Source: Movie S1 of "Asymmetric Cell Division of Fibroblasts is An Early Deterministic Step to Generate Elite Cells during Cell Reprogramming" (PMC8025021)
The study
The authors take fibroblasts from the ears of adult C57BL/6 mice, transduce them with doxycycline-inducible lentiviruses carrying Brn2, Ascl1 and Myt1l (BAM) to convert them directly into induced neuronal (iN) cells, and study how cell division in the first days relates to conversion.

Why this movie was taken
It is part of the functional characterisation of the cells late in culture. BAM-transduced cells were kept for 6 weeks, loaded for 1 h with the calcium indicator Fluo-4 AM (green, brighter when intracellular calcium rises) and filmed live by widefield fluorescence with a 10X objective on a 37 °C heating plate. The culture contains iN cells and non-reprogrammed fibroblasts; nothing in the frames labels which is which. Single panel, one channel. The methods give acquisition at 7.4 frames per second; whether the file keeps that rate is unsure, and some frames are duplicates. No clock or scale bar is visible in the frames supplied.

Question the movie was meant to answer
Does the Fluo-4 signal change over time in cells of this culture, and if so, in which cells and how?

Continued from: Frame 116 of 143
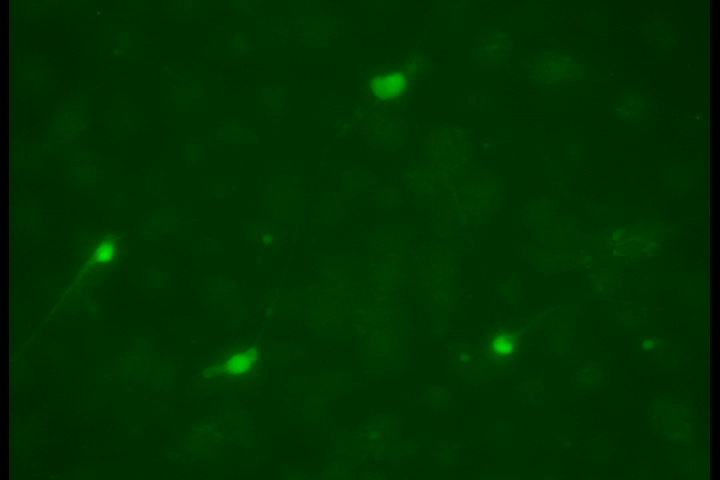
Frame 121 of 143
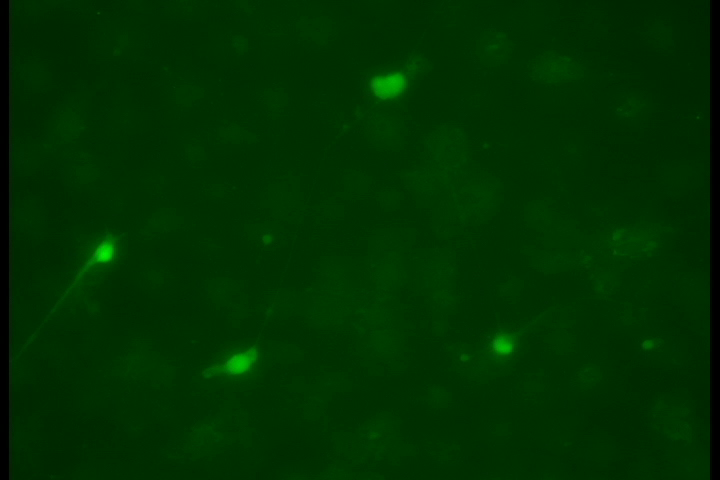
The cell with the long process fires again while the rounded cell is still clearing. Its process stays low through frame 118, then brightens along its whole visible length at 120 and holds at 121, with its soma brighter too. That step happens between two successive distinct images, about 0.14 s at 7.4 images per second, and fits fast calcium entry during spiking, though store release remains possible. It comes some 11 frames after the previous rise.

The rounded cell does not join in: its soma dims and only a weak stretch of neurite remains. After the near-common rise and fall of these two cells, this separate rise favours chance alignment, although an input too weak to fire the rounded cell would be missed.

The two-lobed body is active as well. The dimmer lobe keeps climbing to a peak at 120, one of its largest transients, and its neighbour has a short rise at 118 that has gone by 121. The short-process cell changes little, and the presumed fibroblasts stay steady, so a lamp change is unlikely.

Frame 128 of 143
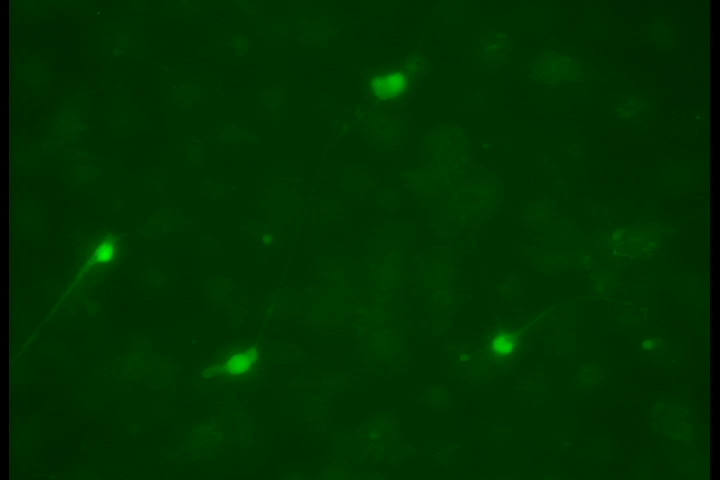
The rounded cell starts a seventh calcium transient from a nearly cleared state. Its soma and neurite are low through frame 126, rise together at 127, and by 128 the neurite is visible along its distal curve while the soma climbs. This onset follows the sixth by about 18 frames, roughly 1.8 s at 7.4 images per second without the duplicates, in line with earlier intervals. The short-process cell's fine neurite also sharpens around 128, as it did near 73 and 90, so its calcium, or that of a thin process running along it, may rise with the rounded cell. Recurrent spontaneous firing remains the likeliest cause, with store oscillations not excluded.

The cell with the long process clears its previous rise by 125 to 126, then fires again over 127 to 128, close to the rounded cell. The dimmer lobe of the two-lobed body decays steadily from its frame 120 peak. Its neighbour rises from 123 to a peak at 125 and then falls, so the lobes again move separately. The presumed fibroblasts show no clear transient.

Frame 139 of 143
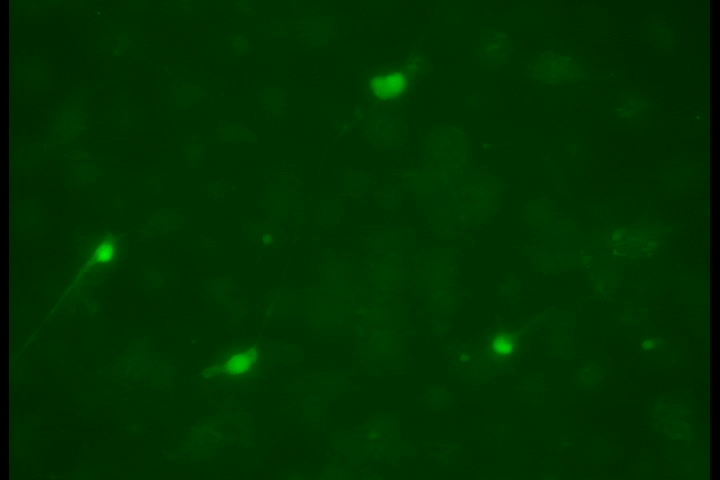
The rounded cell completes its seventh calcium transient and returns toward rest. Its neurite holds a plateau to about frame 133 to 135 and the soma keeps filling to a peak at 133; the distal curve then drops, and by 139 only a weak stretch near the dimmer soma remains. Seven rises with a neurite plateau, a slower somatic filling and neurite-first recovery are best explained by recurrent bouts of spiking that admit calcium, followed by extrusion and reuptake, although only voltage recording or channel block would exclude store oscillations.

The cell with the long process decays from its frame 128 peak, shows a slight rise at 133 and a clearer one at 137, and is falling again by 139, while the rounded cell is still clearing. The dimmer lobe of the two-lobed body has another full transient, rising from 133 to a peak at 137; its neighbour has smaller rises at 133 and 138. The short-process cell gives small, brief rises at 129 and 136. All the neuron-like cells are thus active, though to very different degrees, whereas the presumed fibroblasts again show no clear transient.

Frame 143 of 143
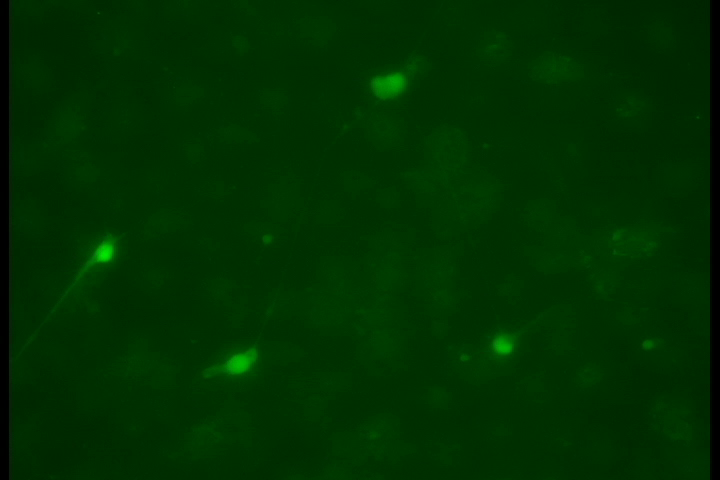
The cell with the long process starts one more calcium rise as the recording ends. Its process is low at frame 140, then stronger along its visible length at 142 and 143, with its soma rising too. The rounded cell is still clearing its seventh transient: its soma goes on dimming and its neurite stays near its low. That is compatible with its earlier 17 to 22 frame intervals, since the seventh rise began at 127. Both lobes of the two-lobed body are falling, and the short-process cell lifts slightly at 142 from a low.

Over the whole movie, calcium activity belongs to the compact, neurite-bearing cells: large plateau-like events in the rounded cell, smaller and faster ones in the long-process cell, clear and separate transients in both lobes, and tiny, brief ones in the short-process cell. The spread, presumed fibroblasts only drift slowly downward, probably by bleaching. Onsets shared by soma and neurite, with neurite-first recovery in the rounded cell, suggest that the probable iN cells are excitable. Without voltage recording, channel block or a neuronal marker, spiking, synaptic drive and cell identity remain inferences.

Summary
Six weeks after BAM transduction, all the compact, neurite-bearing cells, probably iN cells, repeatedly raise and clear cytosolic calcium, each on its own schedule. The file's 143 frames hold 118 distinct images, about 16 s if each is one acquisition at 7.4 per second. The rounded cell rises seven times, starting near frames 11, 33, 55, 73, 90, 109 and 127, or every 1.8 to 2.6 s, by roughly half its signal. Soma and neurite start together; the neurite reaches a plateau within two frames or so and holds it for six to ten, while the soma keeps filling; then the neurite clears first. Probably bouts of spiking open voltage-gated channels, and pumps and exchangers then remove the calcium; store release is not excluded.

The cell with the long process fires about every second, with peaks near frames 6, 13, 23, 30, 39, 48, 55, 63, 68, 73, 82, 95, 100, 110, 121, 128 and 137, and a rise at the end. The two lobes are separate units: the dimmer one has about ten clear transients (largest near 23, 58, 89, 104, 120 and 137), the brighter one others (35–38, 65–69, 83–90, 107–108). The short-process cell shows tiny rises about every 0.7 s. The spread, presumed fibroblasts stay flat apart from a slow downward drift.

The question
Yes, within limits. Fluo-4 signal changes over time in every compact, neurite-bearing cell and in none of the spread cells examined. Frames 10–19, 33–41 and 127–135 show the rounded cell's plateaus, 35–38 and 115–120 the lobes, and 118–120 a one-image jump in the long-process cell. The four large-signal units vary almost independently, which argues against lamp or focus changes and against network-wide bursts. The authors' supplementary legend also reports oscillating iN cells and flat non-reprogrammed fibroblasts. The frames themselves carry no marker, so they do not show which cell is which, nor that action potentials cause the rises. Duplicated frames leave absolute timing uncertain.

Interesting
1. The rounded cell is nearly rhythmic, and its events last about a second. This could be intrinsic bursting, recurrent synaptic input or store oscillations. Confidence is high for recurrence, moderate for rhythm, since only seven events are seen. The dye could also contribute: loading Fluo-4 AM induced calcium spikes in suprachiasmatic neurons that had none before (PMC2835761). Patch recording with tetrodotoxin, synaptic blockers or store depletion, and a genetically encoded indicator, would separate these.

2. The rounded cell's neurite reaches its plateau and clears before the soma, although both start together. Surface-to-volume ratio probably explains much of this, but in developing ciliary ganglion neurons geometry did not suffice for neurites, and local entry and removal mechanisms were proposed (PMC3796547). I am fairly sure of the order. Faster, higher-magnification ratiometric imaging would test the cause.

3. The short-process cell is active at low amplitude, and its thick process, a neurite bead and a small spot nearby, probably a varicosity or growth tip, brighten together. Its neurite and one side of its soma also brighten slightly with the rounded cell. Averaged over the movie, fine strands run from the rounded cell toward the two-lobed body and from there to the short-process cell, so an axon of the rounded cell may reach it, or it may receive weak input. The shared signal is above chance but small, about 1% in the soma. Filling single cells, staining Tuj1 or MAP2, and paired recording would test this.

